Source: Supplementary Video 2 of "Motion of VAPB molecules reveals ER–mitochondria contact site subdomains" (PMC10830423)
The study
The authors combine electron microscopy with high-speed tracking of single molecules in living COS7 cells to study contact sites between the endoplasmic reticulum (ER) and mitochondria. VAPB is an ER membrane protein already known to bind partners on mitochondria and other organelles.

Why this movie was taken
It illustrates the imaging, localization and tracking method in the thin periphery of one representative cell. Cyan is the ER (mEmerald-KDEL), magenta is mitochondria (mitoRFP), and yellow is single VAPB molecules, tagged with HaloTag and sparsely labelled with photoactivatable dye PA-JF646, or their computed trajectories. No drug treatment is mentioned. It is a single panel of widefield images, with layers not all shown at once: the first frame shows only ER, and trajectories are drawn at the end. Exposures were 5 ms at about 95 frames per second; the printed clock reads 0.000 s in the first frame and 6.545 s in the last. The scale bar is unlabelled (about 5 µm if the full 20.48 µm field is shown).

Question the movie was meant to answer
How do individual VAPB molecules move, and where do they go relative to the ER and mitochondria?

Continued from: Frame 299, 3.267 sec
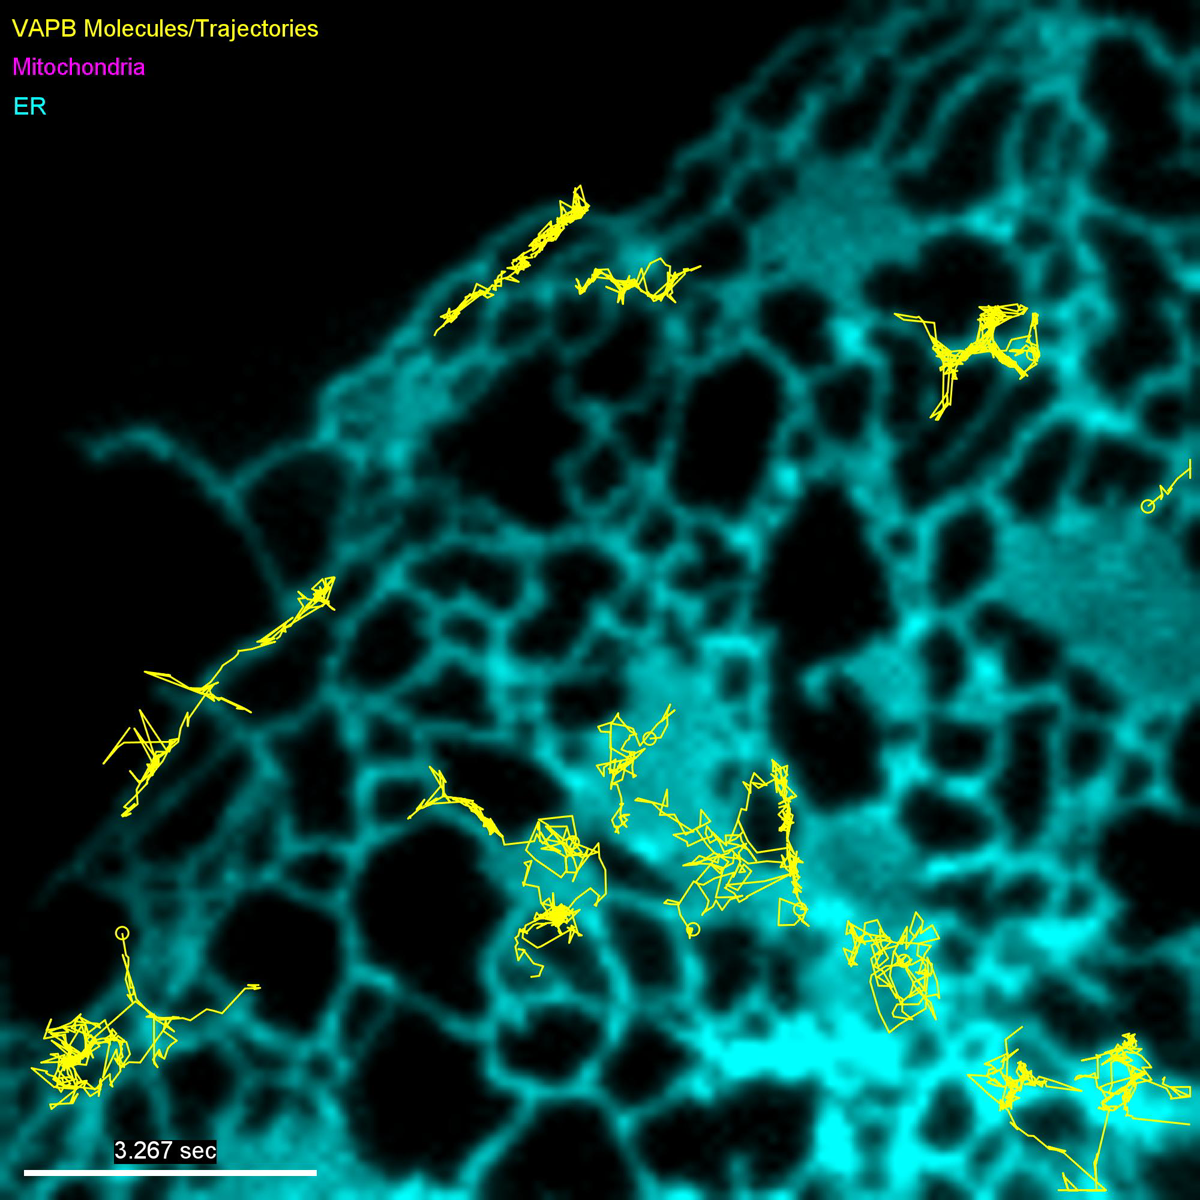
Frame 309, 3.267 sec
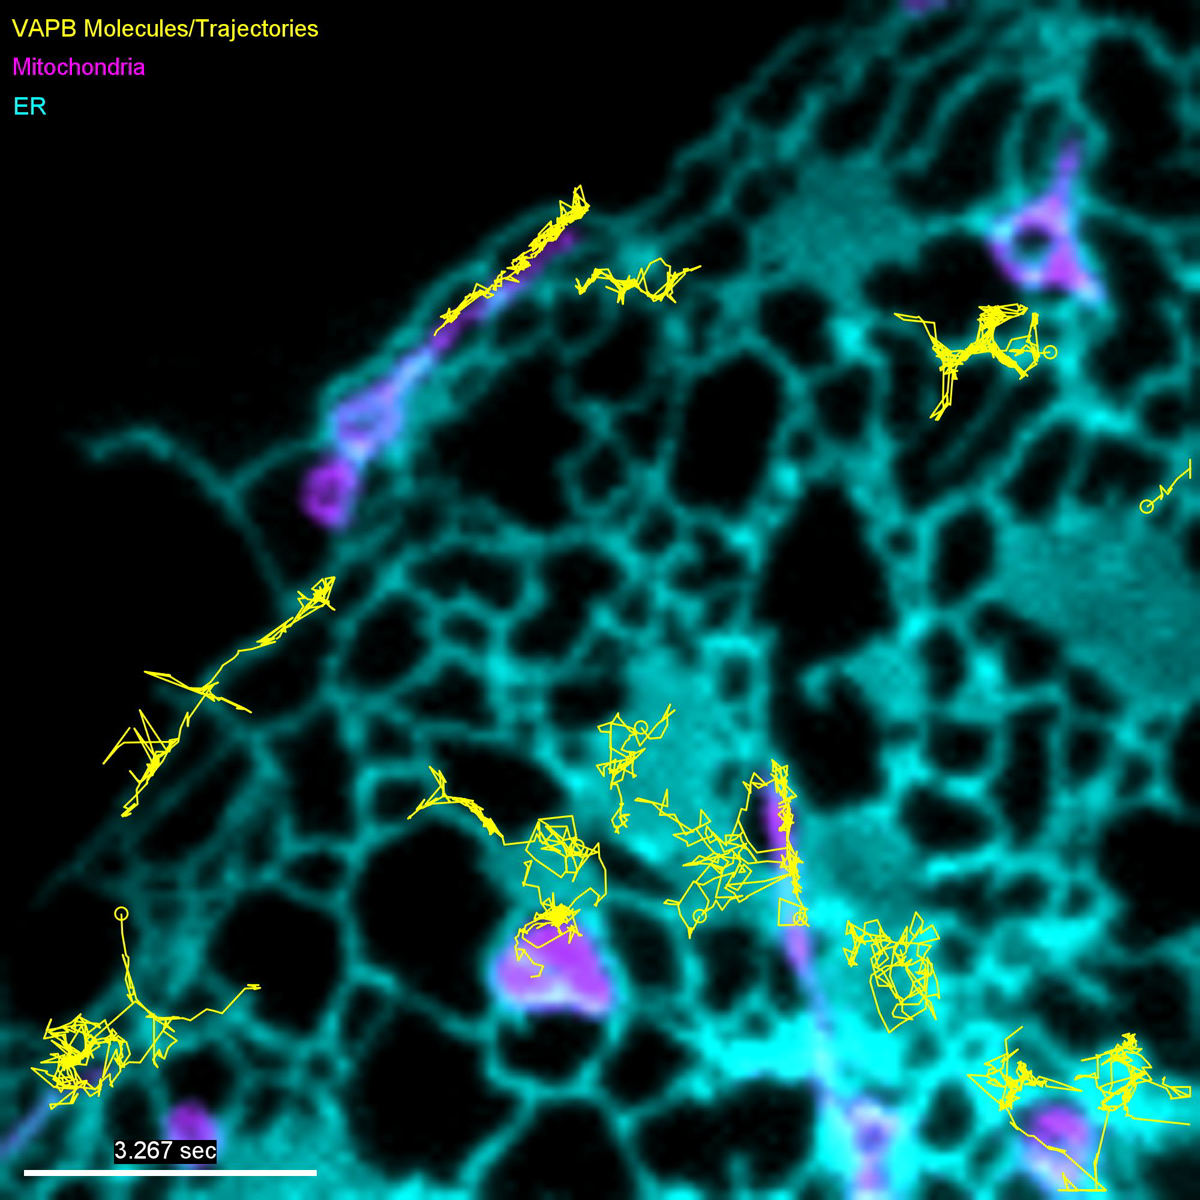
VAPB's accumulated paths can now be placed against mitochondria, because that layer is switched on at the same clock time; the mitochondria have not just arrived. The strongest contact candidate is in the lower mesh, where ER surrounds a compact mitochondrion. The tight knot, about 0.5 µm wide, sits exactly at this organelle's edge, with looser loops in the neighbouring membrane. Its molecule lingered there until about 2.8 s and then left, as expected if VAPB engaged a mitochondrial partner and was released, although ER geometry could also confine it.

The wall beside the small central gap runs along a thin mitochondrion, reviving the contact-site idea. So two of the places where raw spots recurred most are both mitochondrial edges, one with tight confinement and one with shuttling along the organelle that may include brief binding. Another thin mitochondrion lies along part of the long path at the upper margin. Conversely, the compact trail in the dense ER beyond the smooth patch has no mitochondrion beneath it, so confinement alone does not mark these contacts, and the upper-junction trail lies beside, not on, a ring-shaped mitochondrion. Widefield overlap cannot prove tethering across a nanometre-scale gap.

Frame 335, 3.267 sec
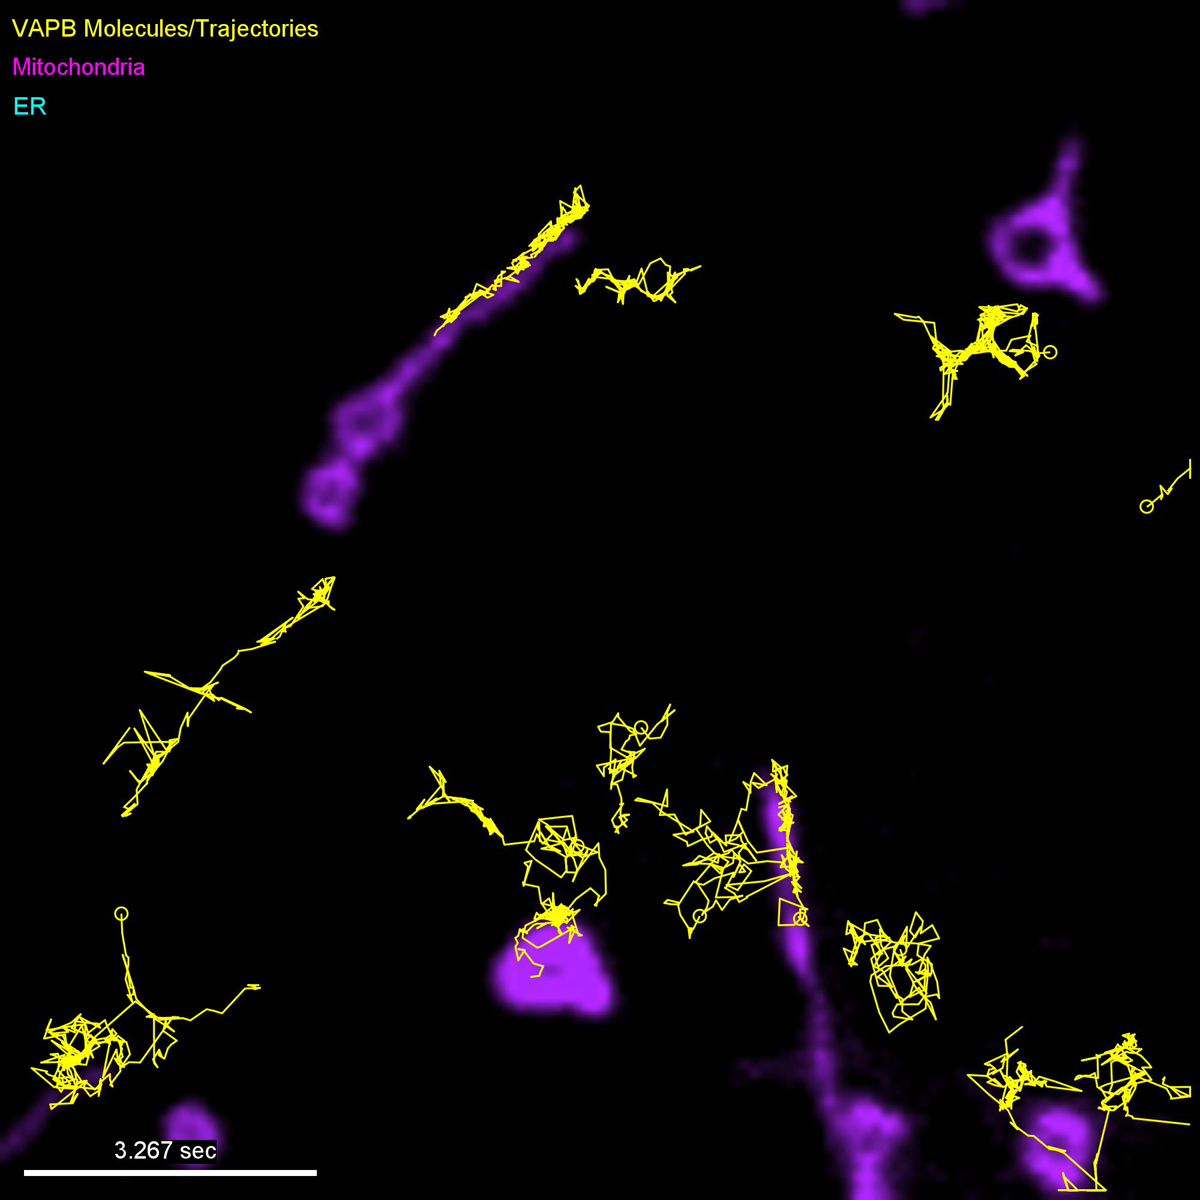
The cell has not advanced: the clock is unchanged and the ER layer has been switched off, so the ER has not been lost. VAPB still travels in that hidden membrane.

With mitochondria unobscured, one more contact candidate stands out. The compact area near the lower margin, about 1.5 µm wide, lies around the tip of a thin mitochondrion, and at least two molecules used it or its edge. One stayed until about 2.8 s and then left along branches that carry no mitochondrion, while another ran off along a tubule earlier. Temporary engagement followed by release would produce this, but so would a small ER loop or sheet there. The long upper-margin path runs beside a thin mitochondrion, mostly along one flank, and stays extended. VAPB can therefore travel next to a mitochondrion without obvious trapping, perhaps because contacts occupy only part of its surface, the nearby ER is not tethered, or binding there is brief.

Several other trails lie away from any mitochondrion, consistent with exploration of the whole ER. The faint mitochondrial side branch beneath the central gap coincides with the brightest ER, so it may be signal bleed-through.

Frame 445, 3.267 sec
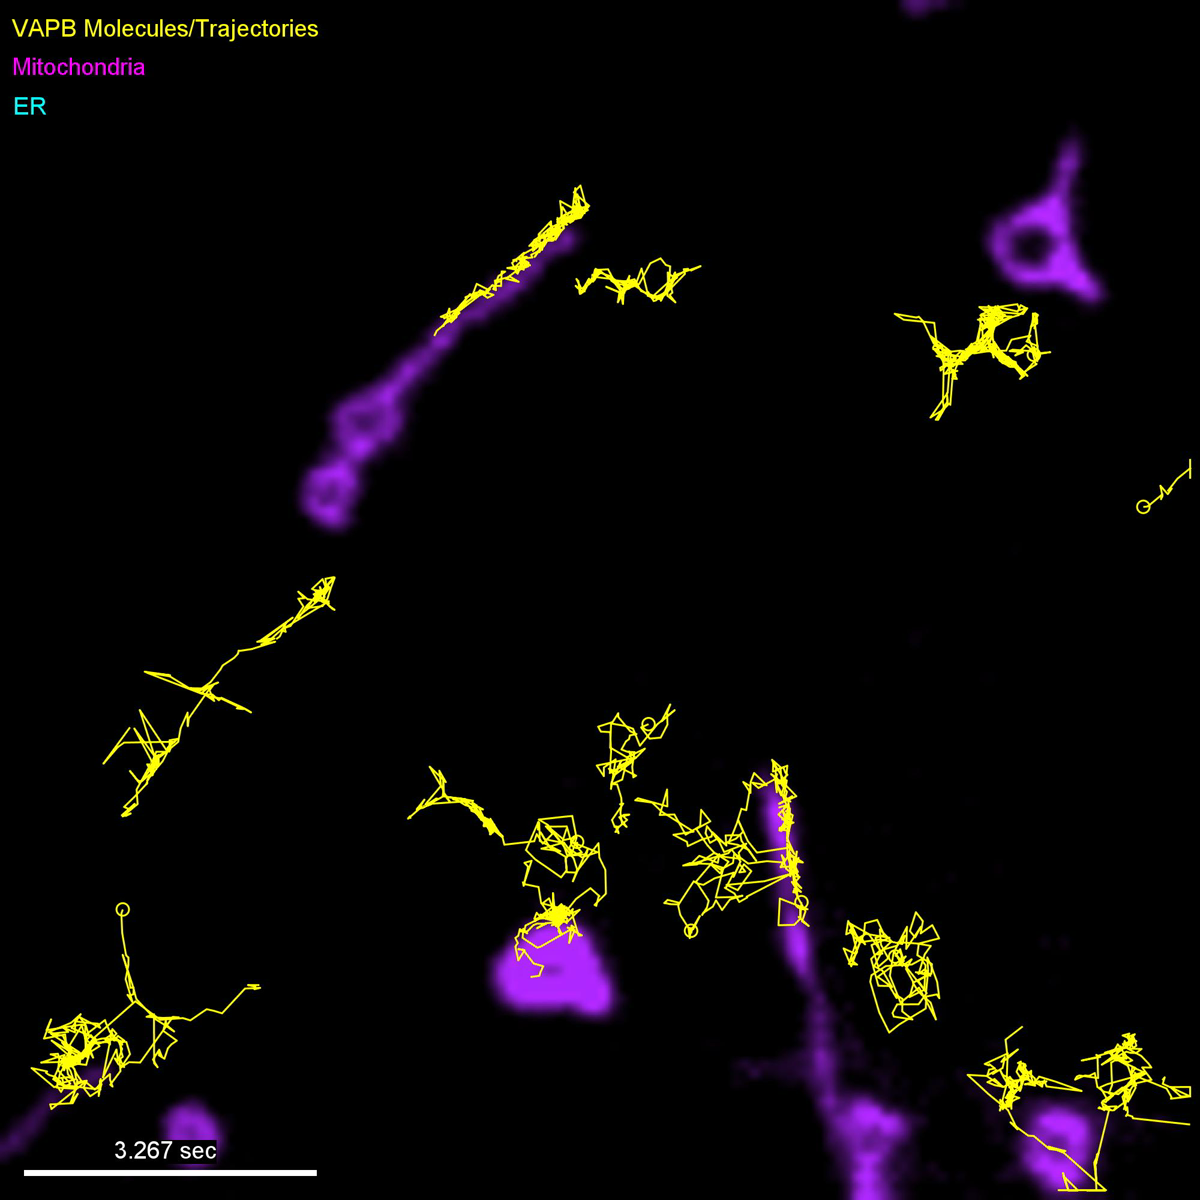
VAPB meets mitochondria in more than one way. During this pause the authors mark three paths in turn as mitochondria-associated: the upper-margin path, the tight knot at the compact mitochondrion, and the trail along the thin central mitochondrion. The first covers about 3.5 µm in a narrow band along one flank, repeatedly reversing, and the third runs about 2.8 µm along its mitochondrion. The knot, by contrast, is only about 0.5 µm wide. Association therefore does not require arrest. A molecule moving within an ER tubule that follows the mitochondrion would produce the long paths, with or without brief partner binding, whereas the knot needs stronger confinement, from a partner or from the local shape of the ER.

The cell itself barely advances. Active molecules shift by only about 0.05-0.3 µm, consistent with one or very few camera frames of roughly 10 ms even though the printed time is unchanged. Both molecules near the central mitochondrion remain mobile, and the upper-junction molecule steps back about 0.3 µm toward the loop it had traced. Mitochondria do not visibly change.

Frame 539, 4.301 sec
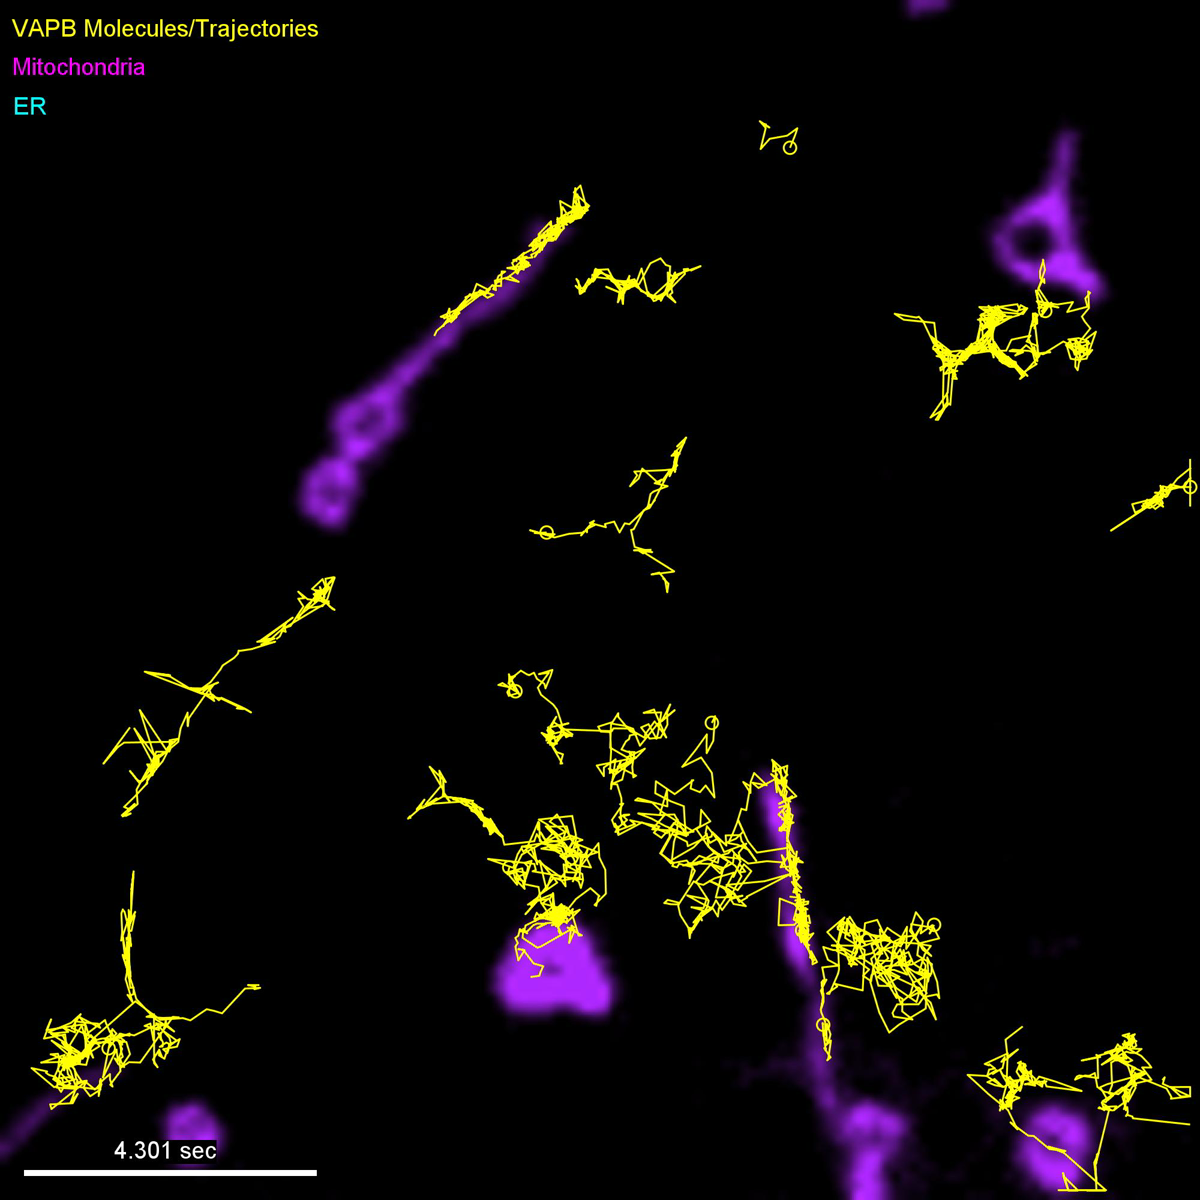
VAPB keeps exchanging between ER beside mitochondria and ER away from them, while the mitochondria barely change. Along the thin central mitochondrion, one molecule stays within about 1.1 µm from 3.267 to 4.301 s, still moving. At about 3.9 s a second molecule crosses from the edge of the dense ER onto a farther stretch of the same mitochondrion and then shuttles along its flank. Repeated brief partner binding or a guiding ER tubule could explain both. The central-patch molecule moves away.

The upper-junction molecule reaches the tail of the ring-shaped mitochondrion by about 3.9 s, follows its side, dips onto the ring near 4.15 s and is out again by about 4.24 s, so it visits this organelle without being held. Beside the compact mitochondrion, a molecule roams the looser loops, comes within about 0.4 µm of the tight knot near 3.6 s and turns away, so reaching the organelle's edge does not always lead to capture. Near the lower margin, the molecule comes back down its branch, and by 4.301 s a marker is again near the mitochondrial tip, as a random walk allows.

Above the central patch, another molecule lingers for about 0.4 s with no mitochondrion nearby, then leaves. ER geometry or another organelle could confine it.

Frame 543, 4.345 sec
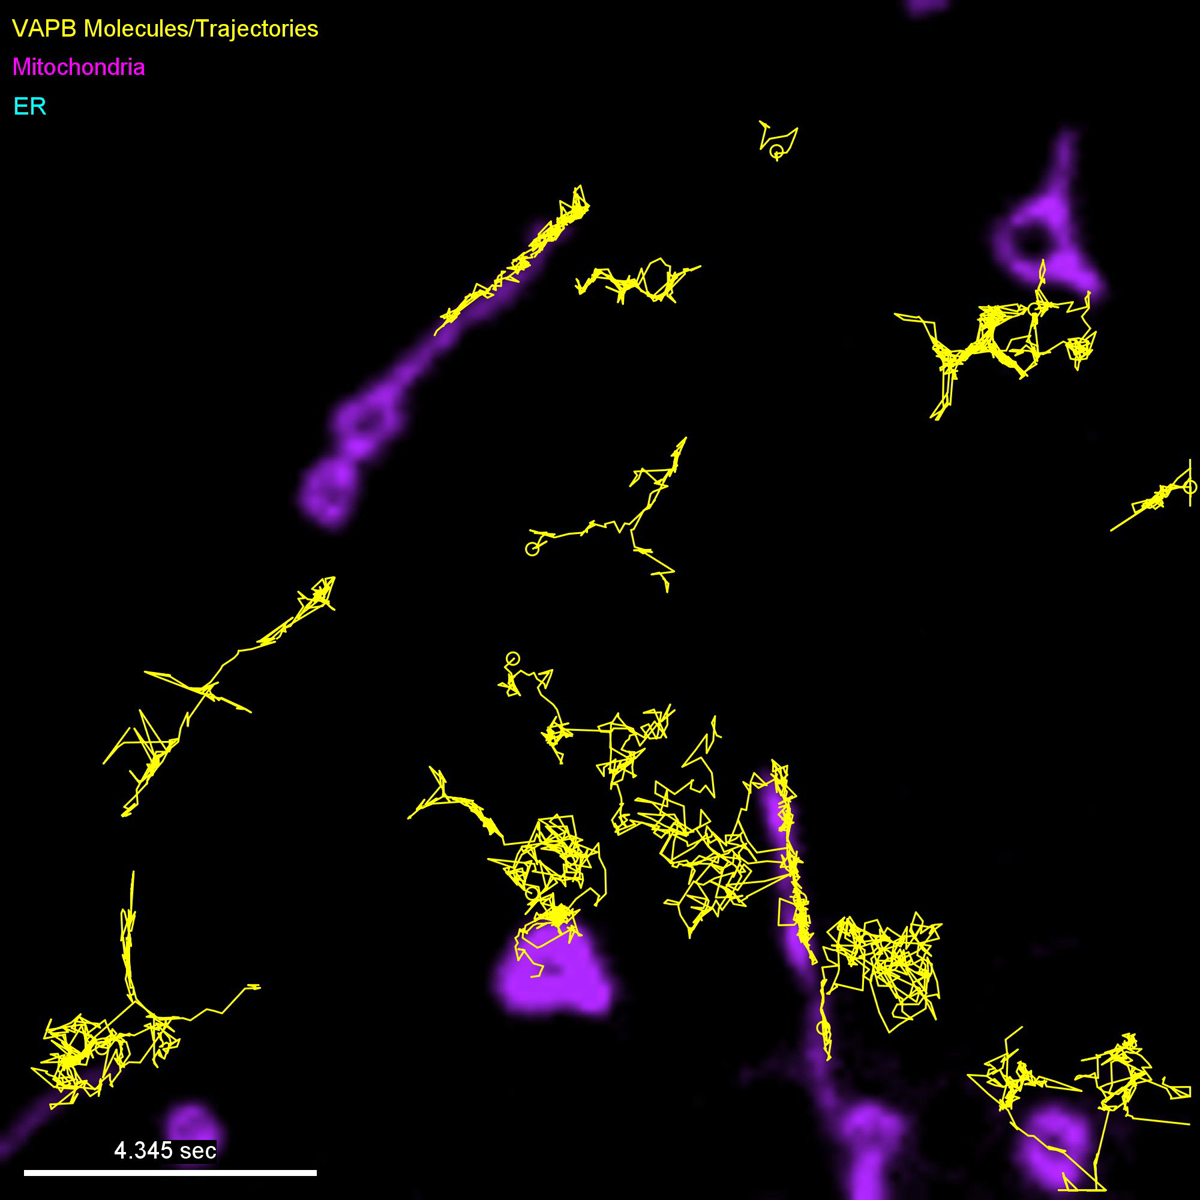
VAPB keeps diffusing through the ER, and these 44 ms, only about four exposures, show individual steps. Away from mitochondria, the molecule that had lingered above the central patch moves about 0.5 µm farther out, mostly in the first half of the interval. Another on the branched trail above it shifts about 0.4 µm, also mainly early on. These steps imply roughly 1 µm²/s or somewhat more, plausible for an unbound ER membrane protein, though single steps are a crude estimate.

Beside the thin central mitochondrion, a molecule slides about 0.25 µm along the flank and returns almost to its starting point. Its near-zero net displacement therefore hides movement and is not arrest. Beside the compact mitochondrion, a molecule in the looser loops is now about 0.6 µm from the tight knot, so it has not visibly been recaptured.

The central-patch molecule loses its position marker by 4.345 s, probably through bleaching, blinking or missed localization. The molecule in the dense ER is probably still tracked within its crowded trail. Mitochondria do not visibly move.

